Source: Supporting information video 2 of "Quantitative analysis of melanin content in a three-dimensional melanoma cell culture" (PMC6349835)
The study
The authors grow B16 mouse melanoma cells (lines B16F10 and B16F1) either on flat surfaces or in 3D culture without attachment to a surface, and develop a way to measure the pigment melanin in the 3D cultures.

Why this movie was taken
It is part of the basic description of the 3D culture. Cells are most likely in a hanging drop (25 µl of medium with 0.24% methylcellulose, 500 to 2,000 cells per drop, 1,000 chosen as standard), filmed by a compact imager inside the incubator. The caption does not say which B16 line or culture format is shown; an ultra-low attachment plate cannot be excluded. No drug treatment is mentioned. The image is greyscale transmitted light, with no fluorescent marker. One panel, 97 frames; the printed clock runs from 0 to 48 h, so about 30 min per frame. No scale bar is shown.

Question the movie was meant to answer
How do the positions of the cells, their contacts and the overall shape and size of the cell group change over time in this culture?

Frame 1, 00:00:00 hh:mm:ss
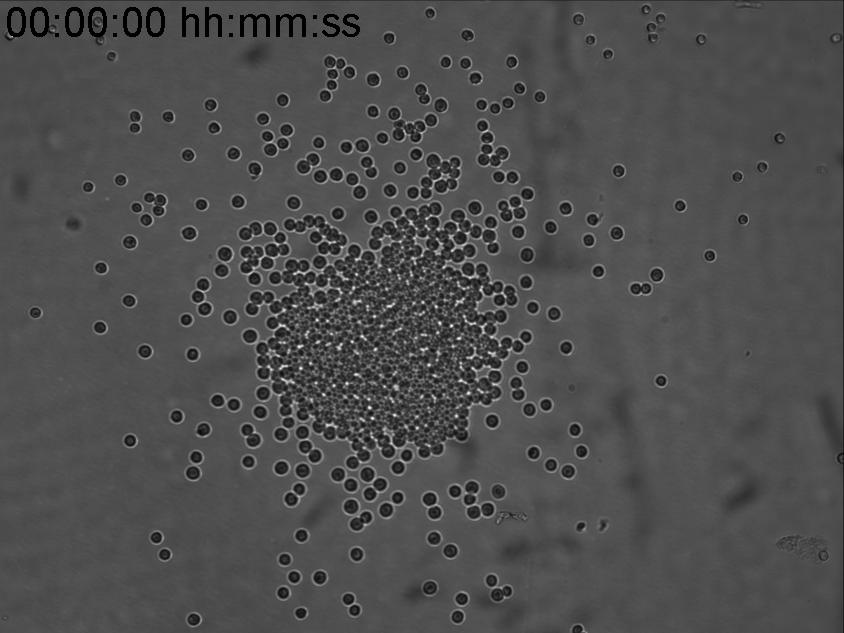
These B16 mouse melanoma cells have nothing to spread on, so they can anchor only to one another. In a hanging drop, the likely format here, cells sink through the medium and collect at the curved lower surface, while methylcellulose thickens the medium. In other suspension cultures, cadherins then join neighbouring cells and cortical actomyosin pulls the contacts tight, turning a loose heap into a compact spheroid. B16 cells can also make melanin in melanosomes, and the study needs to measure it in such 3D groups. The movie asks how 48 h of contact, movement and probably proliferation reshape the population.

At time zero the cells are gathered but not yet compacted. Nearly all are round and separately outlined, without protrusions, as expected of recently dissociated cells. Several hundred crowd into a central heap with a ragged edge, and light still passes between them, so sealed contacts are not evident. The finer grain at its centre probably reflects overlapping layers rather than smaller cells. Around it lie singles, pairs and short chains; some pairs could be daughters, but chance contact is enough to explain them. The crowding most likely reflects settling, since one frame cannot show active attraction. The cells' darkness is largely refraction, so it does not report melanin.

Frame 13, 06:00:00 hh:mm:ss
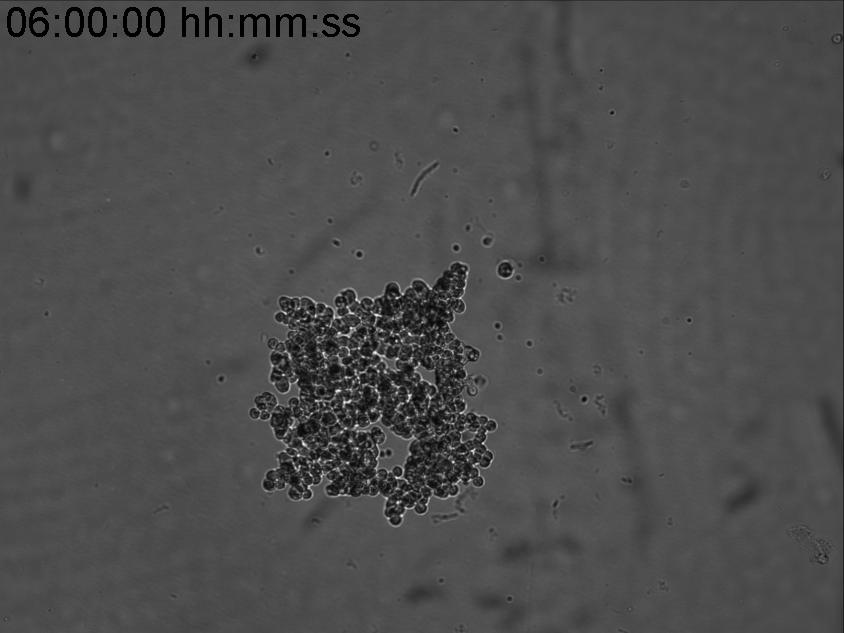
The melanoma cells have gone from lying together to holding together. Gathering came first and fast: within an hour most scattered cells had joined the group from all sides, widening it, and by 2 h almost no singles remained. Inward travel from every direction over many cell diameters fits cells sliding down a curved drop surface better than crawling, since they have no substrate and stay round, although fluid flow could contribute.

A slower phase followed. Gaps opened in the sheet from about 1 to 2 h, and by 6 h some had closed while a few larger holes remained, as cells bunched into darker, thicker lumps and the whole outline shrank. A chain of cells trailing from the edge at 2 h was gone by 3 h, probably drawn in. Adhesive cells pulling on neighbours would produce this: probably cadherin contacts under actomyosin tension, tearing a thin sheet where links are weak. Cells at the lumpy margin remain individually distinct, so compaction is incomplete, and the shrinking area does not mean cell loss.

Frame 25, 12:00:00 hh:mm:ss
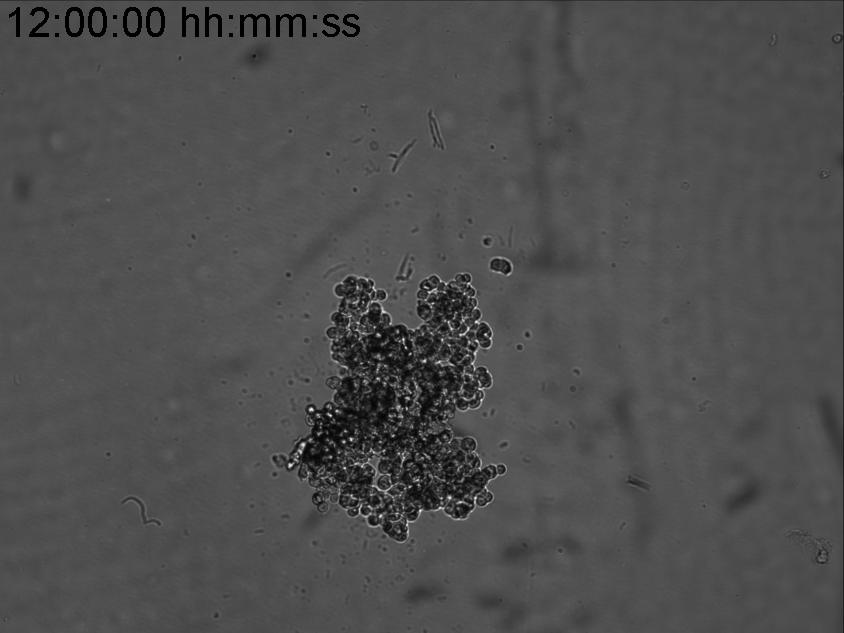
The melanoma group is now pulling itself from a flat sheet into a thicker, three-dimensional mass, but unevenly. Its footprint reached its smallest at about 9 h, roughly half that at 1 h, and it had darkened against the medium, so the shrinkage fits cells stacking rather than being lost. By 7 h its largest hole had shrunk; from 8 h clefts deepened on both flanks, and by 10 h a dark waist joined two lobes. At 12 h the upper part is narrower, though the overall length has hardly fallen and the footprint has stopped shrinking. The sheet is probably folding as adhesive contacts and actomyosin tension pull harder in some places than others. Cells on one flank look blurred or bright, consistent with lifting out of focus; darkness here suggests thickness, not melanin. A new notch has opened between two arms, so the mass is not yet cohesive enough to round up.

A lone cell that appeared beside the group at 6 h became a doublet split by a clear cleft at 9:30 with no visible partner arriving, so it almost certainly divided. It stayed almost in place as the group contracted, suggesting that contact within the group, rather than continued settling, now drives the reshaping.

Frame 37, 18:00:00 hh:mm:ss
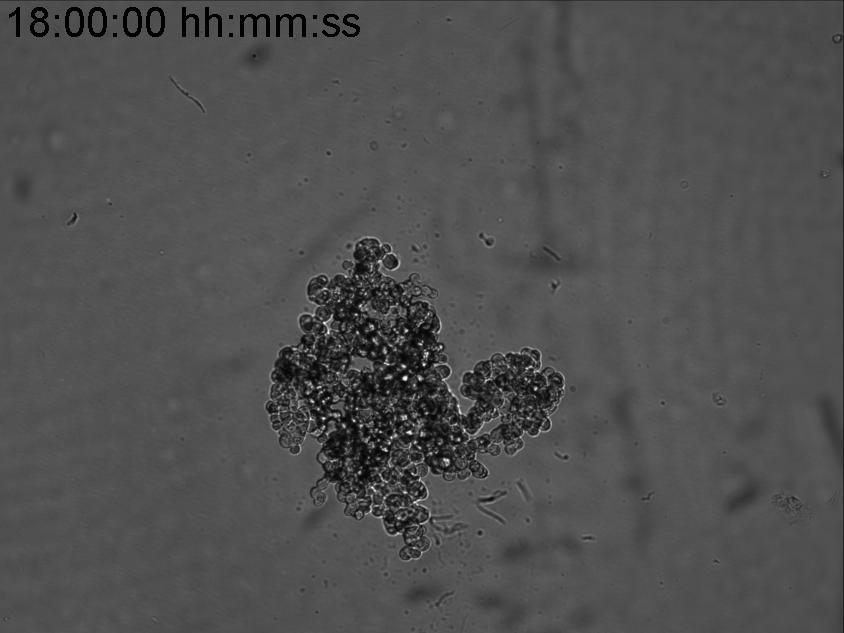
The melanoma group is still rearranging rather than compacting, and its footprint has grown by about a quarter since 12 h instead of shrinking. By 13 h the notch between the two upper arms was gone and the group ended in one narrow tip. A lobe then extended from the opposite end, and by 17 to 18 h it had swung upward into a hook joined by a thin strand of cells. Holes opened in the middle from about 14 h and shifted without sealing. Cell contacts are therefore strong enough to carry lobes along but not to round the mass up, so my earlier picture of steady thickening was too simple.

Uneven actomyosin pull, probably with folds opening out, could produce this: the group became slightly paler as it spread, up to 16 h. Slow flow in the medium may help swing the lobes. Division may add area, but no doubling can be read from overlapping cells. The outlying doublet stayed put until 15 h, neared the flank at 16 h and was gone by 16:30, probably captured.

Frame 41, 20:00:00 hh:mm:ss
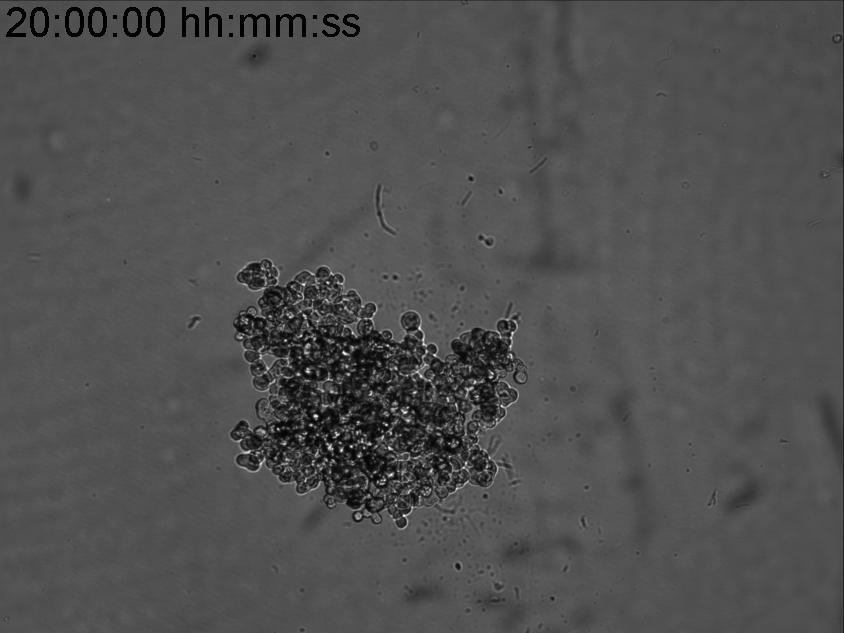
The melanoma group is folding its appendages back in, but this repacks its outline rather than shrinking it: the footprint has not fallen since 18 h and is about 5% larger. Between 18 and 19:30 h cells bridged the gap between hook and body and the hook broadened into a lobe fused along its flank; the tail at the lower end was drawn in by about 19 h. The central hole narrowed to a slit and is no longer clear at 20 h. Length fell by about a sixth while width held, giving a squatter mass with its gaps filled.

New contacts probably zip up along touching edges, with cell tension shortening the free margin. This fits adhesive, tissue-like cohesion, but rounding remains partial: the upper lobe has swung sideways, a notch now indents the opposite flank, and margin cells stay individually outlined. A non-living fibre drifted toward the group, so passive settling or flow still acts here; the lobe swung the opposite way, so that drift alone does not explain its movement, though local flow or rotation could contribute.

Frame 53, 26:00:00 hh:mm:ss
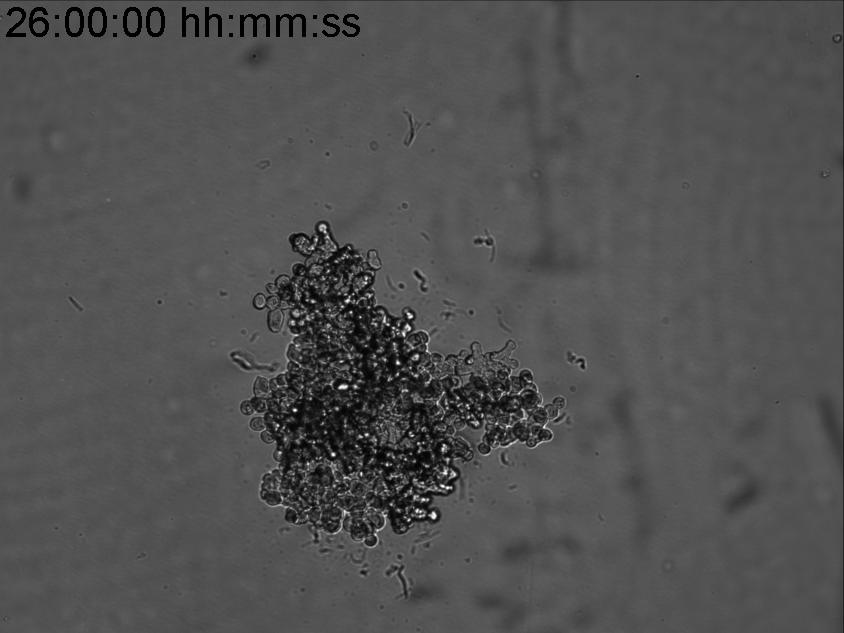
The melanoma group is branching again, so the squat shape at 20 h was not a lasting step towards a sphere. One small gap along a flank, bordered by a chain of cells at 21 h, had closed by 22 h, and the short side chains below it were drawn in by about 25 h. At the same time the upper lobe narrowed into a projection. The opposite lobe, which I described as fused along the flank, became necked between 22 and 25 h, then swung downward into a sideways arm by 26 h. The group is now about 15% longer than at 20 h and covers about a tenth more area, yet it is no paler, so it is not simply spreading thinner; growth and division may be adding cell material.

Contacts hold under bending, but cohesion probably acts locally, gathering cells into lumps while weak strips between them work as hinges. A fibre drifting up to the flank shows that passive transport persists, and flow may help turn the arm. Some margin cells now look pear- or club-shaped, perhaps stretched by neighbours, blebbing or protruding; stress or death cannot be judged here.

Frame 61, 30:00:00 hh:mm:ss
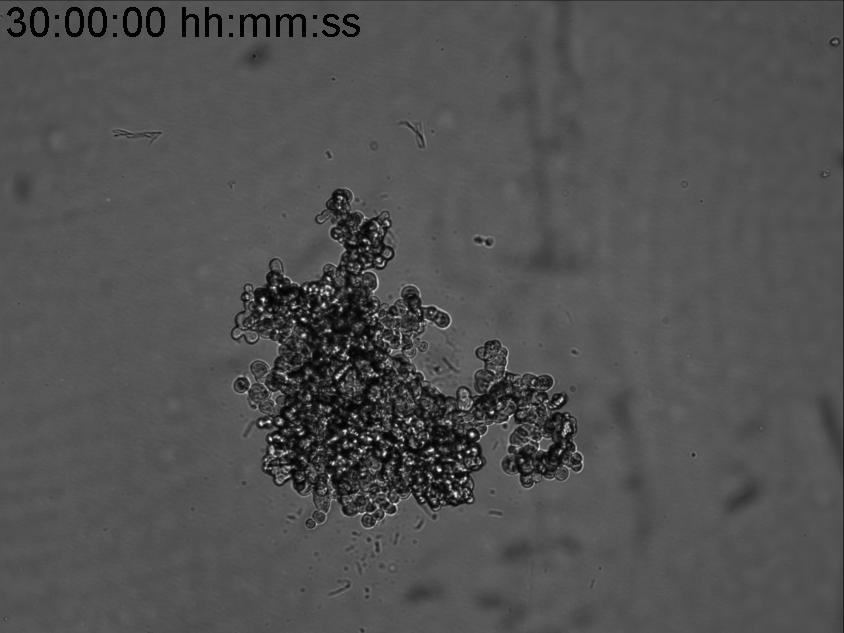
The melanoma group is drawing its margins out into thin branches while its main body keeps about the same breadth, so it is not compacting. The upper projection split into two prongs by about 27:30; one then narrowed into a short tower of cells as the lower edge drew in, so overall length rose only slightly. Cells may be pulled towards thicker, better-connected regions, leaving narrow strips between them, although a flap turning edge-on would look the same.

The side arm first swung upward, by 27:30, then dropped again. A gap opened between it and the body at about 28:30, and by 29 h, as the arm swung down, the thin upper bridge had parted, leaving a short stub on the flank and a narrow neck lower down as the visible attachment. Earlier I said contacts hold under bending; this bridge shows that they can also fail or be remodelled where few cells share the load. Actomyosin tension could do this, but the arm's reversal also fits drag from flow or rotation of the group. No clump visibly broke free, so the surviving links still hold the group together.

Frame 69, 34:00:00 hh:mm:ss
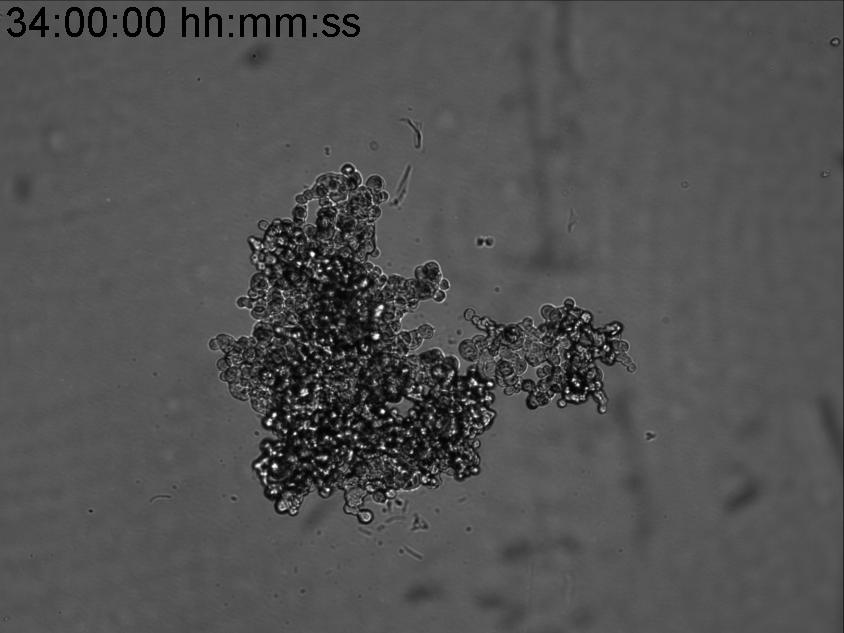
The melanoma group is closing one cleft while loosening its side arm, and it is enlarging. By 30:30 the dark upper tower had become a broad, pale lobe of separately visible cells. So fast a change fits a thin flap turning face-on better than new growth. The neighbouring shoulder then rose, and the cleft between them had largely closed by 33:30, probably through new adhesive contacts.

The arm folded down against the flank by about 31:30 and met the body more broadly at 33:30, yet by 34 h it had swung up and out, leaving at most a narrow link. Touching therefore did not become lasting fusion. The half-hour swing suggests a weak hinge turned by flow or rotation, with actomyosin tension perhaps helping; a fibre drifting past supports passive transport.

Over these four hours the footprint rose by about a fifth without the group becoming paler. Spreading alone should have thinned it, so cell growth and division probably contribute, though they cannot be counted. A reopened gap in the lower body and pale cells spreading from the opposite flank show that compaction remains local.

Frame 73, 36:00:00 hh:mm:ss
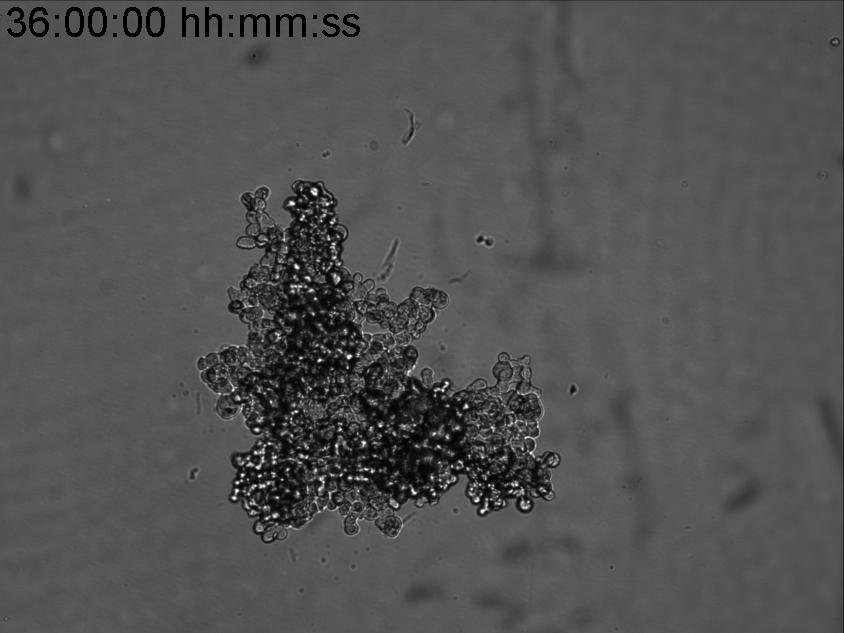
The melanoma group is folding its loosened side arm back in, reversing the outward swing at 34 h. By 34:30 cells linked the arm to the body on both sides of a small gap; this gap shrank by 35 h and was largely gone by 35:30. At 36 h the arm lies broadly along the flank, making the group about 15% narrower with almost unchanged length. New adhesive contacts probably zipped along the touching edges, with actomyosin tension helping. Passive transport may also contribute: a free speck beyond the arm moved inward about as far as the arm's tip, although other debris nearby hardly shifted.

The adjoining lower lobe darkened as the gap within it disappeared, consistent with cells stacking. Meanwhile the pale upper lobe spread into two prongs by 35 h, then became a narrow, dark tower again by 36 h, supporting a thin flap turning or folding rather than growing. Margin cells remain individually outlined, and earlier detachments mean this broader contact may not last.

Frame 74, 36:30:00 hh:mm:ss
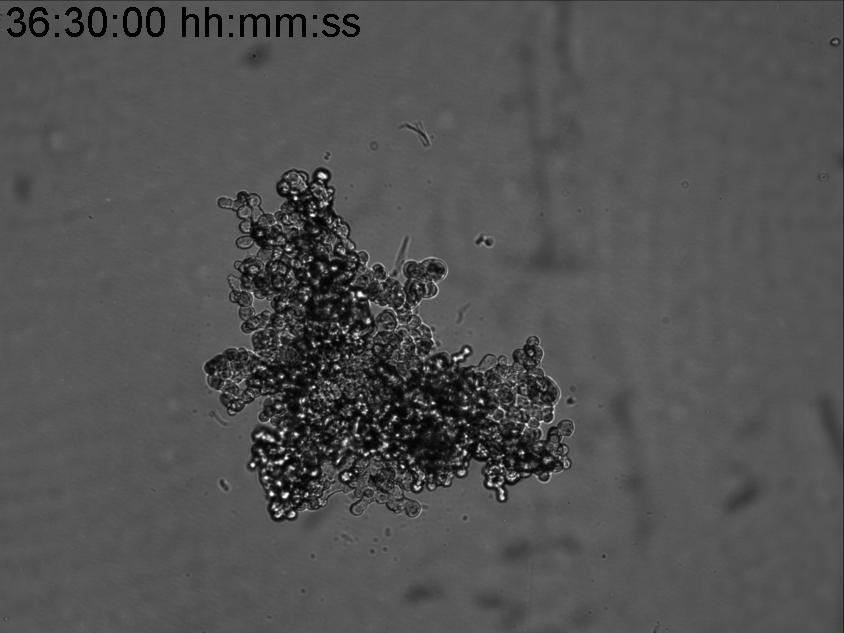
The melanoma group is turning and shifting largely as one connected body, with only local reshaping. Over this half hour the side arm rose, the lower lobe moved inward and up, and the tower's tip leaned away from the arm: together, a rotation of a few degrees plus a small upward shift. A nearby pair of specks hardly moved, so this is not a shift of the image. Slow flow or rebalancing of an uneven mass could turn it, although cell tension cannot be excluded.

The arm kept its broad contact with the flank while it moved, so that junction now carries load, at least briefly. Elsewhere cells were redistributed: the tower lost its sharp, narrow outline as paler flank cells and a side chain came to lie closer against it, while the projection between tower and arm became more knobbly and narrowly attached. A flap tilting again, with some adhesive bunching, probably explains this better than growth. Rounding has not advanced.

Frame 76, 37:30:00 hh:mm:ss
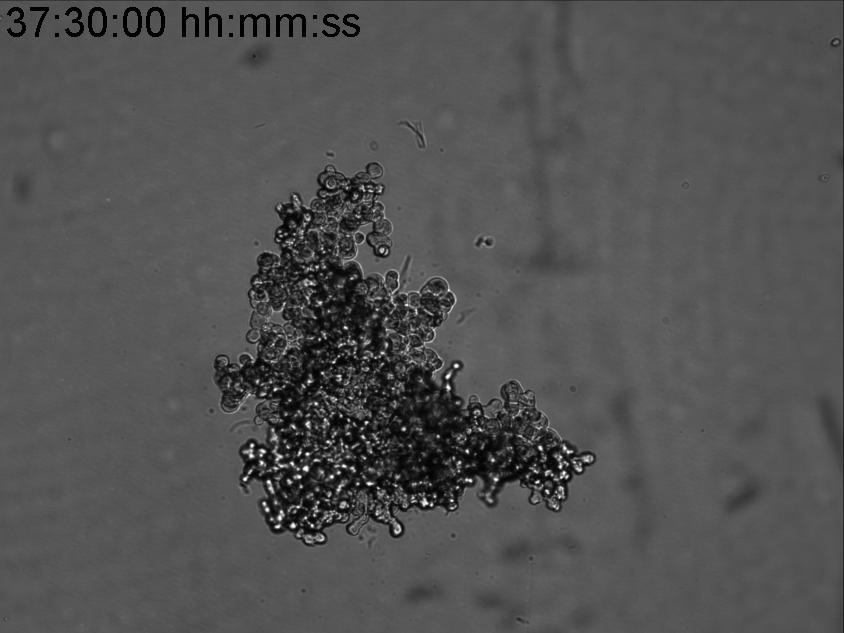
The melanoma group is swinging back the other way, so the turn at 36:30 was not the start of steady rotation. The tower now leans toward the side arm, the arm's tip has dropped and most of the group has shifted slightly downward, while the nearby pair of specks stayed put. Such reversals fit slow flow or rebalancing of an uneven mass better than cells pulling in one direction. The arm stayed attached through the reversal, strengthening the case that its junction carries load.

Local folding adds to this turn. The dark tower tip opened into a pale lobe of separate cells, again suggesting a tilting flap, while the arm's pale upper sheet became a darker, narrower wedge. The projection between them, narrowly attached at 36:30, sits broadly against the body from 37:00, probably through new contacts. A hole in the lower lobe opened by 37:00 and was gone by 37:30, by closure or overlap. The group is slightly longer and wider, not rounder.

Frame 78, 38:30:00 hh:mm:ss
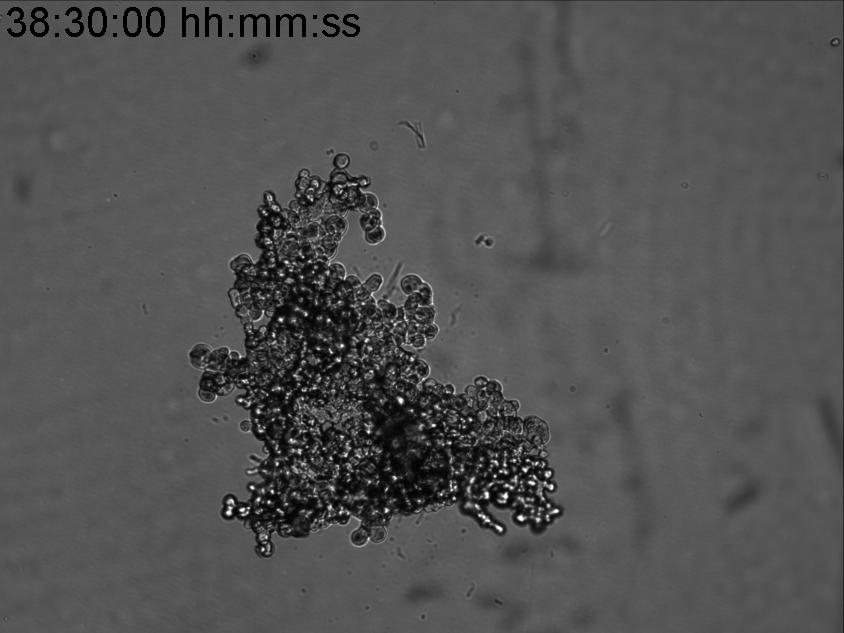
The melanoma group is drifting sideways as one piece while its arm is folding down against it. Over the hour almost every part of the body moved about two cell diameters away from the arm side, but the nearby pair of specks stayed put, so the group itself moved. Slow flow or resettling of an uneven mass probably carried it, and thin debris beside the cleft moved the same way, though less far.

The arm's tip dropped much further than a slight turn of the body would explain, so its junction also bent. The arm now joins the flank more broadly, and a stalk of cells projecting above the junction shortened by 38:00 and was no longer distinct by 38:30, absorbed or tilted out of view. New contacts and actomyosin tension could secure this fold.

Thinning continues elsewhere: a notch deepened beside the tower, leaving a hooked chain of cells, and a pale patch widened in the body beside a darker, blurred core. Cells are probably being redistributed between thin and thick regions, so the group is not rounding up.

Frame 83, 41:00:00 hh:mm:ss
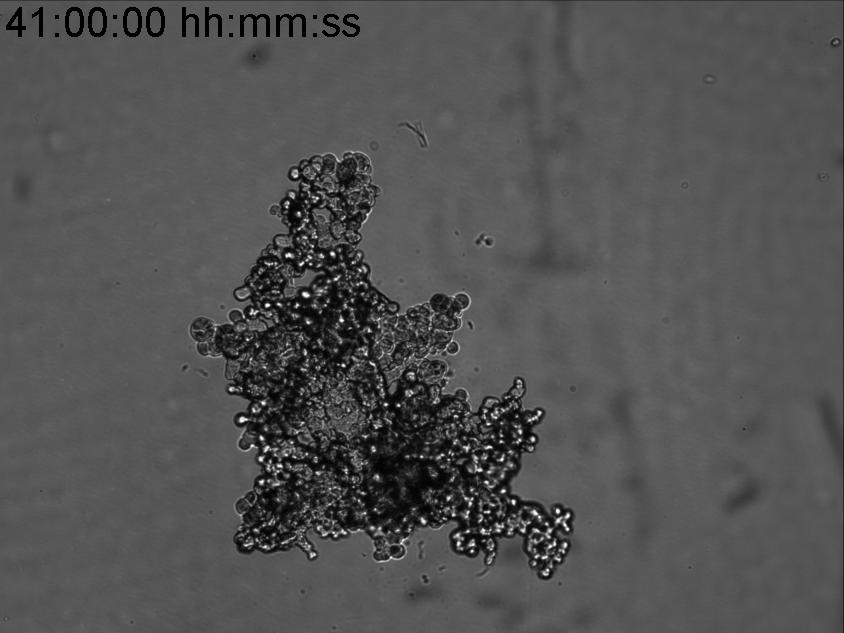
The melanoma group is gathering its tower back together while its side arm, folded down at 38:30, opens into a branched network. The hooked chain at the tower's tip drew up against the tower by 39:00, split into two prongs by 39:30 and formed one rounded lobe by 40:30. New contacts could secure that merger, although tilting may bring cells into line. A small hole now lies near the lobe's base, so gathering in one place again goes with thinning in another.

The arm's pale upper sheet gave way to beaded chains around gaps by 40:00 to 40:30. At 41:00 it has an upright prong and a drooping tail, joined to a denser base. Tension may be pulling cells into cords, but a turning sheet would look similar.

The opposite flank's side cluster rose as the dark core and the tail sank, so the body probably tilted or sheared while holding together. The pale patch persists. The footprint has grown by about 8% since 38:30 without the group becoming clearly paler, which fits added cell material as well as branching; rounding has not advanced.

